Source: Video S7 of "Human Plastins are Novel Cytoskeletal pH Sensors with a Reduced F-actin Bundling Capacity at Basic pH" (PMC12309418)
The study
Plastins are proteins that cross-link actin filaments into bundles. The authors study human plastin 2 (PLS2) and plastin 3 with purified proteins and in cultured cells, at different pH values.

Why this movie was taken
It is part of a live-cell series comparing PLS2 variants while intracellular pH (pHi) is set experimentally. A Xenopus laevis XTC fibroblast transiently expresses mEmerald-PLS2-S5D (a mutant mimicking phosphorylation at Ser5; green, left) and mCherry-β-actin (magenta, middle); the right panel is the merge. The cell is first filmed in normal medium (label: pre-clamp, pHi 7.4), then in nigericin buffers, which bring pHi to the buffer pH. The last label is pHi 8.0; the intermediate clamp is probably pH 6.5, from the text. Images are 1 min apart: about 10 min pre-clamp, then about 25 min per buffer. The printed clock appears to restart at each step. Scale bar 20 µm.

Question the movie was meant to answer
How are PLS2-S5D and actin distributed in the cell under each pH condition, and does either distribution change?

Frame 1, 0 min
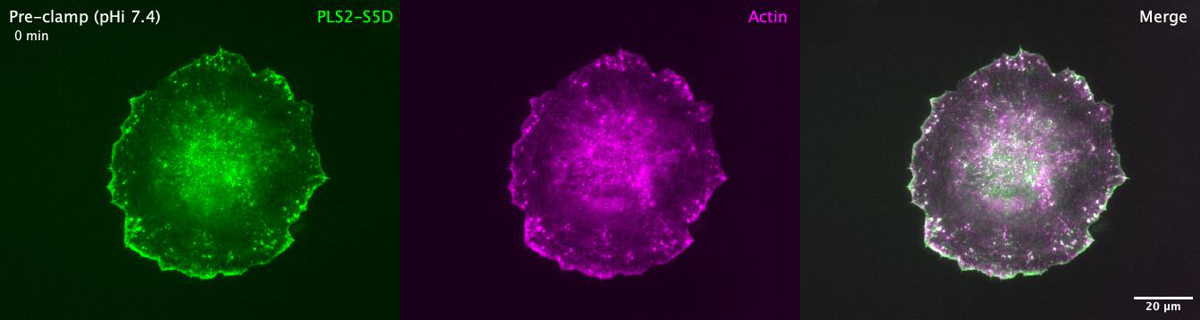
This XTC fibroblast has spread into a broad disc about 75–80 µm across, with a thin, actin-rich margin around its whole perimeter. In such cells, actin generally polymerises against the edge membrane, flows inward and disassembles, so the margin is continually rebuilt. Plastin's two actin-binding domains let one molecule bridge two filaments, and phosphorylation at Ser5, mimicked here by S5D, is reported to favour actin association in cells by speeding binding [PMC2821400]. Nigericin exchanges K⁺ for H⁺ across the membrane, so the buffers can set pHi and test whether pH alters where plastin binds or how actin itself is organised.

At pHi 7.4, PLS2-S5D is already concentrated on actin structures. It forms a narrow, nearly continuous rim along the scalloped edge and fills small pointed protrusions, probably where filaments are bundled. The merge suggests that the rim is richer in plastin relative to actin than the cytoplasm just behind it, although this depends on channel scaling. Behind the rim, both proteins share many puncta and short clusters, possibly adhesion-associated actin or actin patches. The centre holds fine plastin and actin speckles over a diffuse haze, which probably includes unbound protein in the thicker cell body. One frame cannot show turnover, so this is the spatial baseline.

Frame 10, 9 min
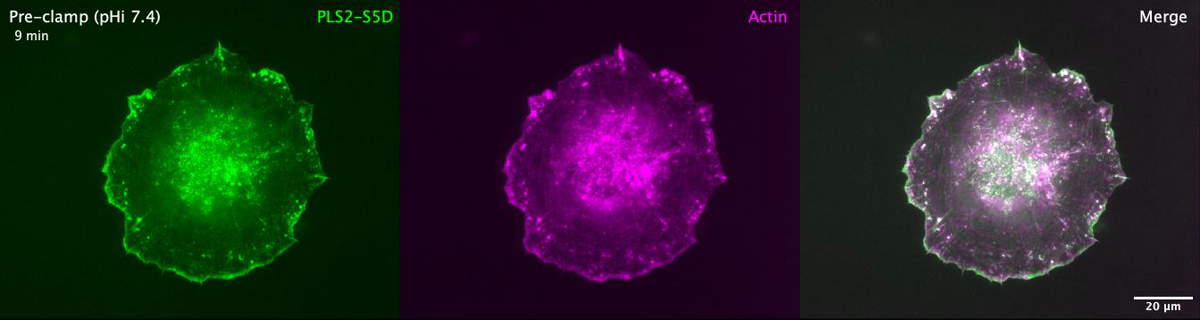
At constant pHi 7.4, the cell keeps its overall architecture while remodelling the actin inside it. PLS2-S5D still forms the thin rim nine minutes later, although parts of the edge have shifted by a micrometre or two, mostly outward along the left and lower margins, so the cell has spread slightly. A rim that outlasts these edge movements suggests that plastin keeps binding newly made actin there, but exchange is not measured directly.

Just behind the edge, many shared puncta have disappeared or moved, and the large lower-left cluster broke up within the first few minutes. A pointed spike at the top sharpened early, by about 3 min, with both proteins in it, and stayed. Later, clusters built up in the upper-left lobe and re-formed in the upper-right one. A straight fibre running from the centre toward the right margin appeared within a few minutes, was clearest at about 5–6 min and then weakened; it carries both proteins, so it is probably a transient bundle. The central speckles look denser, perhaps through inward transport or actomyosin contraction. All this is baseline variability, against which any clamp effect must be judged.

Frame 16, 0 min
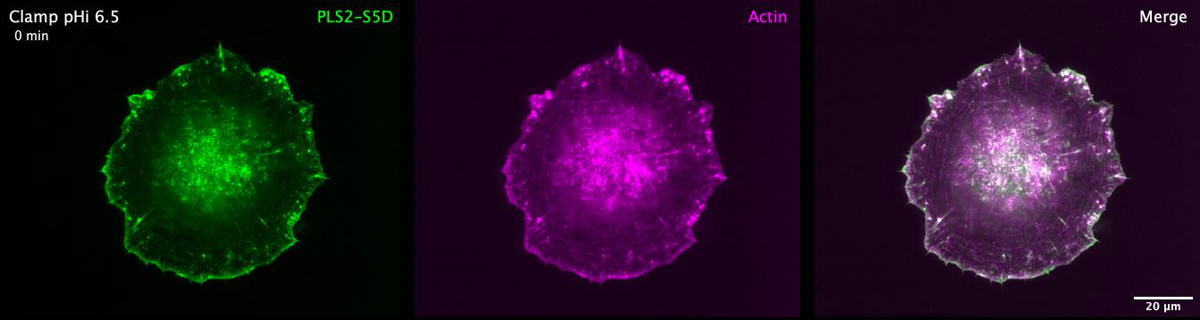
The cell is now in the pHi 6.5 buffer, confirming the acidic step, and PLS2-S5D stays on the peripheral rim and spikes. The buffer change itself was not filmed, so the clock's zero is the first image after it and the time since acidification is unknown. Acidification has not stripped this mutant from edge actin, and the cell has neither retracted nor spread appreciably.

What differs is the interior, where PLS2-S5D now marks more thin, straight elements. Short needles run inward from the left margin, fibres lengthen beside the lower-left cluster, and the fibre toward the right edge is distinct again in both proteins. Some central speckles have become short streaks. Probably filaments are being gathered into bundles, either because plastin cross-links them more effectively or because acid-slowed cofilin lets filaments persist; ADF/cofilin proteins are known pH sensors [PMC3865727]. Contraction, the high-K⁺ buffer or a small focus change could also contribute, and similar needles and fibres came and went at baseline.

The slightly weaker plastin haze cannot be read as binding of the free pool, because the background outside the cell fell sharply in the plastin channel with the medium change, while the actin background did not change.

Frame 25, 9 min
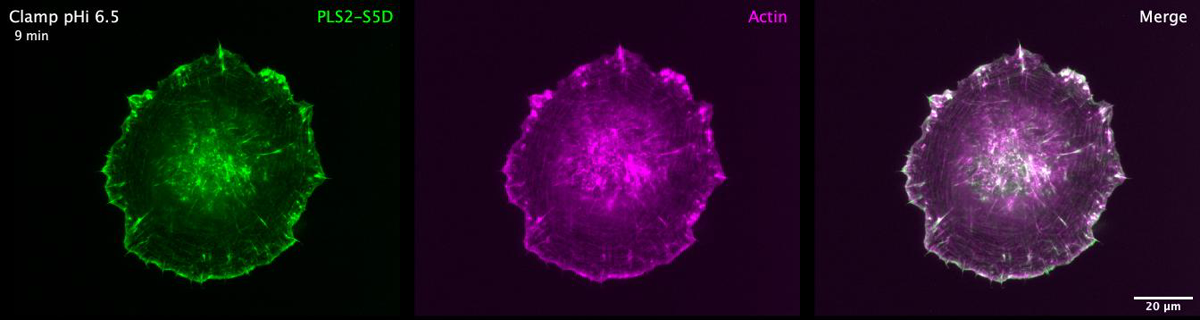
At pHi 6.5 the cell consolidates its interior actin into longer-lived bundles while its outline almost stops moving. PLS2-S5D in the centre shifts gradually from dense dots over haze to fewer dots and more short streaks, clear by about 5 min. The fibre toward the right margin, transient at baseline, now stays in place for all nine minutes and sharpens, with thinner fibres joining it. Actin shares the main fibre, and fine concentric arcs become clearer in the peripheral lamella of both proteins.

The rim, the upper lobes and the top spike keep the same positions to within about 0.2 µm, and the spike's root remains plastin-rich. Persistence of both edge and fibres favours slowed actin turnover, probably from weaker cofilin severing, over a brief contraction. Longer-lived filaments would give plastin more time to cross-link them, although tighter plastin binding could itself stabilise them.

The central plastin haze falls by about a sixth while the rim and bundles brighten. The whole-cell plastin signal drops only about 2%, so this is mainly redistribution rather than bleaching. Actin shifts the same way, dimming by about a tenth in the centre and rising at the rim, so more filaments at the edge, or a thinner cell body, explain part of plastin's shift.

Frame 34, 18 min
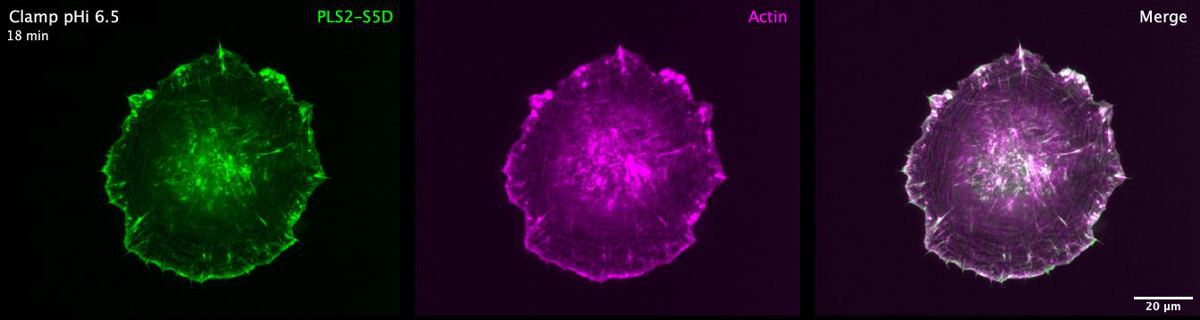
The cell has settled into a near-static state at pHi 6.5, with little remodelling beyond slow coarsening of the central actin and a gradual build-up of actin in the rim. The rim, edge spikes and fibre toward the right margin, all carrying PLS2-S5D, hold their positions, whereas over a similar time at pHi 7.4 edge clusters formed and dispersed. The concentric lamellar arcs move by less than about 0.1 µm in nine minutes, so inward actin flow is essentially absent. Reduced cofilin-driven disassembly would limit the monomer supply for new growth, but reduced myosin activity or nigericin-related metabolic stress could do the same.

In the centre, actin gathers gradually into coarser clumps and streaks, so the network is not completely frozen. Plastin shares many of these, and the two proteins now match there more closely than at baseline. Actin-poor patches between streaks look relatively plastin-rich in the merge, but plastin is also dimmer in them than on the streaks.

Actin rises by nearly a tenth at the rim while plastin rises only a few percent. With so little turnover, the persistent rim may reflect plastin retained on, or exchanging among, old filaments rather than binding to newly made actin.

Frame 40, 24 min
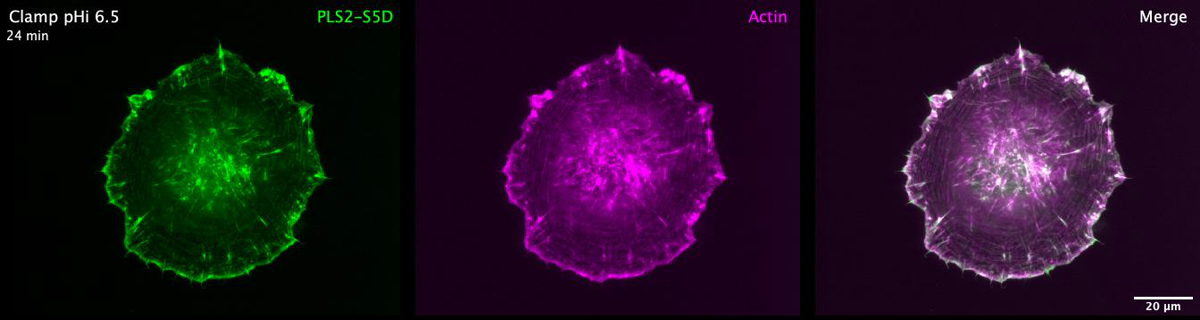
The cell holds its pHi 6.5 state through the end of this clamp, with almost no remodelling in six more minutes. The plastin rim, the edge spikes, the lower-left cluster with its inward-pointing needles, and the fibre toward the right margin all stay in place. The lamellar arcs keep the same spacing and position, so inward actin flow remains negligible. Only the central clumps and streaks shift slightly, leaving the actin-poor patches between them, where plastin is also relatively weak, largely intact.

This stability shows that PLS2-S5D remains associated with actin throughout about 25 min of acid, without progressive loss from the edge. It fits filaments that are rarely severed and stay cross-linked, but plastin molecules could still exchange rapidly on a static scaffold: in focal adhesions of other cells, wild-type L-plastin (PLS2) recovers most of its bleached signal within 20 s [PMC2821400]. Only photobleaching or single-molecule tracking would show that here. Nor can the static state separate a direct pH effect from reduced ATP or cell damage. Resumed edge movement and actin flow after a later rise in pHi would argue that the arrest is reversible.

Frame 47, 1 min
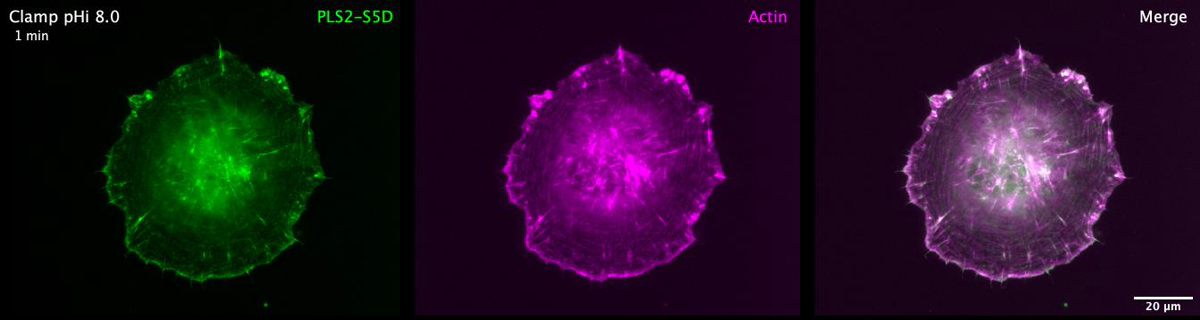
Raising pHi to 8.0 shifts PLS2-S5D from actin structures toward a diffuse pool, while the actin scaffold stays almost unchanged. The buffer change was again not filmed, so the shift began at an unknown time before the first image. In that image plastin has already dimmed by more than a quarter on the rim, and also on the upper lobes and central streaks, while the haze over the thick cell body has brightened by about a quarter; both trends strengthen by 1 min, when the rim has lost nearly 40%. Rim actin falls only about a tenth, so the plastin-to-actin ratio there has dropped.

Because actin edges, arcs and fibres persist, plastin is probably releasing from existing filaments rather than losing its binding sites, consistent with weaker binding at alkaline pH. mEmerald may brighten as pH rises, but that alone would not dim the rim, and the whole-cell plastin signal rises only about 6–8%. Actin haze also rises by about a tenth over the centre and central actin softens, so a thicker cell body or a slight focus change adds to the haze without explaining most of it.

The returning haze argues against bleaching as the main cause of its earlier dimming, although acid quenching of mEmerald may have contributed. Edge movement has not yet visibly resumed.

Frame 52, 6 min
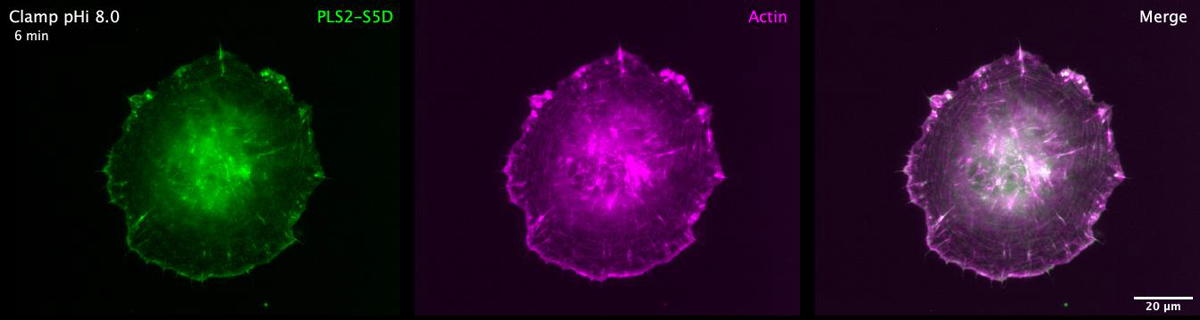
PLS2-S5D continues to shift from actin toward the diffuse pool at pHi 8.0, but more slowly than during the first minute. Plastin fades by about an eighth along the rim and also on the fine lamellar arcs and short needles near the lower margin, while the haze over the cell body rises slightly. Actin keeps its rim and arcs, so the edge and spikes look more actin-dominated in the merge. This supports net plastin release from a surviving scaffold, probably through weaker binding at alkaline pH.

Release is incomplete but general. The lower-left cluster and the fibre toward the right margin still hold plastin, yet they lose at least as much of it as the rim in these minutes, while actin in them changes little. The actin-dense upper lobes lose somewhat less, perhaps because many neighbouring sites favour rebinding. The fibre stays sharp in actin, which makes defocus a less likely main cause of the haze.

The arrest also begins to ease. The lamellar arcs, stationary in acid, creep inward by 0.1–0.2 µm in five minutes in both proteins, all round the cell. This is far too slow to reshape the outline yet, but it shows that the network can slide again, through weak contraction or renewed flow.

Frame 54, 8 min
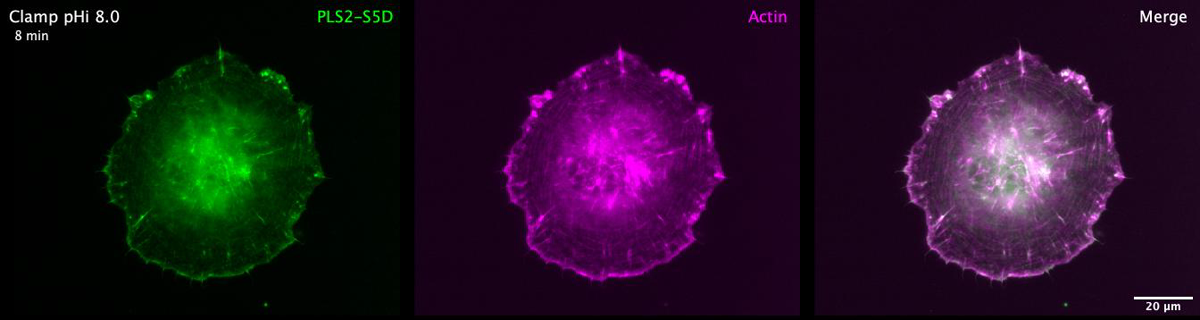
PLS2-S5D has nearly reached a new balance between actin-bound and diffuse pools at pHi 8.0, with little net redistribution over these two minutes. The haze over the cell body stays strong, while the rim, fine edge spikes and short needles inside the left margin keep a thin plastin signal. At most, plastin fades slightly further on the lower-left cluster, a change close to frame-to-frame variation. A fast initial loss followed by this slow phase fits weaker binding that settles at a lower occupancy, rather than continuing release until the filaments are bare. It also fits the unknown time the cell takes to reach pH 8.0. The residual plastin may sit in dense bundles where rebinding is frequent, or S5D may keep some affinity at alkaline pH; the movie cannot separate these.

Actin retains its rim, lamellar arcs and fibre toward the right margin, and the outline hardly moves in so short a time. The slow inward creep of the arcs continues at a few hundredths of a micrometre per minute, so the scaffold is no longer fully arrested, even though turnover has not visibly recovered.

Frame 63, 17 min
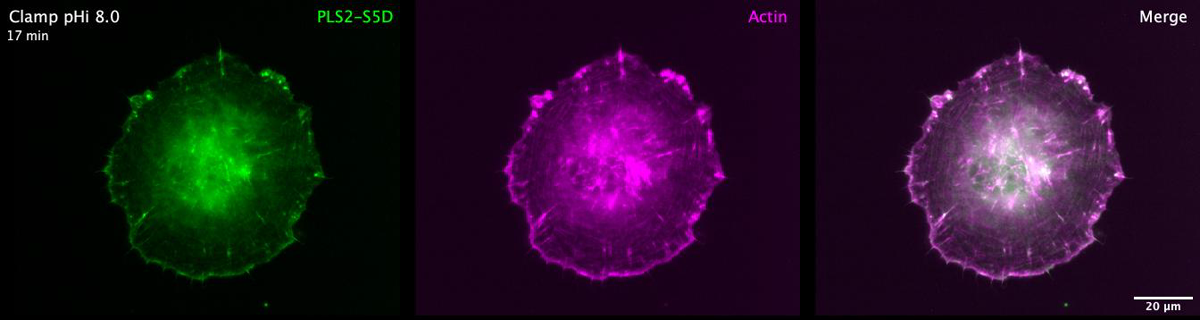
The cell holds its pHi 8.0 plastin distribution for nine more minutes, while its actin scaffold slowly draws inward. The plastin haze over the cell body persists, and a thin signal remains on the rim, the top spike and the fibre toward the right margin. Plastin drops a little further on the lower-left cluster although actin there does not, so slow release, or exchange toward a lower occupancy, continues locally.

Actin keeps its rim, spikes, lamellar arcs and central clumps, but they are not quite static. The arcs slide inward by another 0.15–0.25 µm, and the margin at the lower left pulls in by more than half a micrometre, leaving its needles closer to the edge; the upper lobes stay anchored. The acid-associated arrest has therefore partly reversed, as gentle retraction rather than the protrusion and cluster turnover seen at pHi 7.4.

The scaffold survives with less bound plastin, so high plastin occupancy is evidently not needed to preserve it over this time; other cross-linkers or slow turnover could hold it together. Alkaline pH would be expected to favour cofilin activity [PMC3865727], so renewed disassembly with myosin pulling on a less cross-linked network could drive the retraction. Remodelling remains far below baseline, and low ATP or lasting nigericin stress could limit it.

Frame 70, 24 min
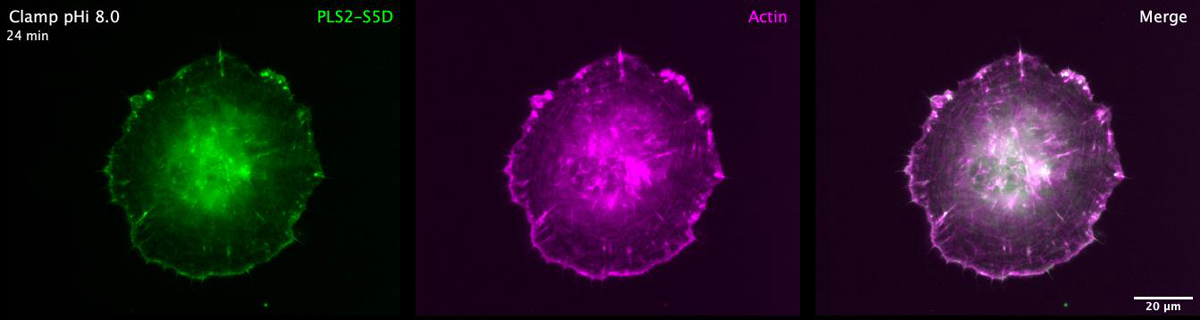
The cell stays in its pHi 8.0 state to about 24 min, with no clear net shift of PLS2-S5D between the diffuse pool and actin over these seven minutes. The central haze and the thin plastin signal on the rim, top spike and lower-left cluster persist, so this mutant keeps partial actin association at alkaline pH. Actin holds its edge, arcs and fibre toward the right margin, with slight rearrangement among the central streaks. The arcs creep inward by about another 0.2 µm, and the lower-left margin has now retracted by more than 1 µm since this clamp's first image.

In the centre, rounded patches between actin strands are weak in actin and also somewhat weak in plastin. They look plastin-rich in the merge only because actin drops more there, so they are probably organelles or vacuoles excluding filaments, with diffuse plastin above or below them.

Across the movie, plastin had already left much of the rim by the first image at pHi 8.0, while actin, arrested in acid, only later showed a slow retraction. That separation favours a pH effect on plastin binding over loss of filaments. In the companion cell carrying S5D/H207K, plastin stays bright on edge bundles at pHi 8.0 under the same labelled clamps, which argues against bleaching or buffer as the cause. One cell clamped in a single order, without a return to pH 7.4, still cannot show that the release is reversible.

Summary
PLS2-S5D associates with the actin scaffold of this spread XTC fibroblast, about 75–80 µm across. At pHi 7.4 (0–9 min), plastin marked the thin rim, small protrusions and many puncta over a central haze, while clusters and a transient fibre came and went and the cell spread slightly. In the first images at pHi 6.5, plastin stayed at the edge and marked more needles. By 5–9 min the central dots had given way to streaks and fewer dots over a weaker haze, the fibre persisted and lamellar arcs sharpened. The edge and arcs then stayed put through 24 min, while central actin coarsened and rim actin slowly built up, probably because turnover and flow were reduced.

By the first image at pHi 8.0, plastin had dimmed on the rim and streaks and the haze had brightened. The buffer change was not filmed, so the delay is unknown. The shift slowed by 6–8 min, leaving about half of the rim's plastin signal, while rim actin fell only about a tenth. Actin kept its edge, arcs and main fibre, but arcs that were still in acid crept inward at about 0.02–0.03 µm/min, and the lower-left margin retracted by more than 1 µm by 24 min. Plastin therefore probably binds more weakly at alkaline pH and leaves a surviving scaffold, though it remains partly attached.

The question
The movie answers this partly. At pHi 7.4, PLS2-S5D occupies rim and puncta plus a diffuse pool (0 min). At pHi 6.5 it stays on the edge and becomes more prominent on streaks and fibres (9 and 24 min); actin also becomes more fibrous and static. At pHi 8.0 plastin shifts substantially, but incompletely, toward the diffuse pool, while actin's layout changes little apart from slow inward retraction (1, 8 and 24 min).

The alkaline shift is the clearest result. In companion movies, a wild-type PLS2 cell shows a similar shift, whereas S5D/H207K stays bright on edge bundles at pHi 8.0, so neither bleaching nor the buffer alone explains it. The acid gain is less certain because the plastin background fell with the medium change and actin moved toward the edge too. One cell per variant, a fixed clamp order and mEmerald's possible pH sensitivity prevent a firm conclusion about affinity or about S5D itself.

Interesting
First, actin remodelling stopped in acid and returned at pHi 8.0 only as slow inward creep and local retraction, without the protrusion and cluster turnover of pHi 7.4. In the companion S5D/H207K cell the arrest also lifts at pHi 8.0, with faster contraction, so nigericin does not block all movement. pH acting on cofilin or myosin, weaker cross-linking, or low ATP could each set the pace. I am confident of the arrest and the creep, not their cause. Clamping at pH 7.4, reversing the order and measuring ATP and actin speckle flow would test it.

Second, plastin loss at pHi 8.0 was general: the main fibre and lower-left cluster lost as large a share as the rim, while the actin-dense upper lobes kept more. Dense clusters may favour rebinding. I am moderately sure of the pattern, as near-saturated lobes and overlying haze confound it. Plastin-to-actin ratios and photobleaching of each structure at each pH would help.

Third, rounded central patches became distinct as the central actin coarsened. They are poor in actin and also relatively weak in plastin, although the merge makes them look plastin-rich. They may be organelles or vacuoles that exclude filaments. I am unsure; confocal stacks with a volume marker and nuclear or membrane dyes would distinguish these.

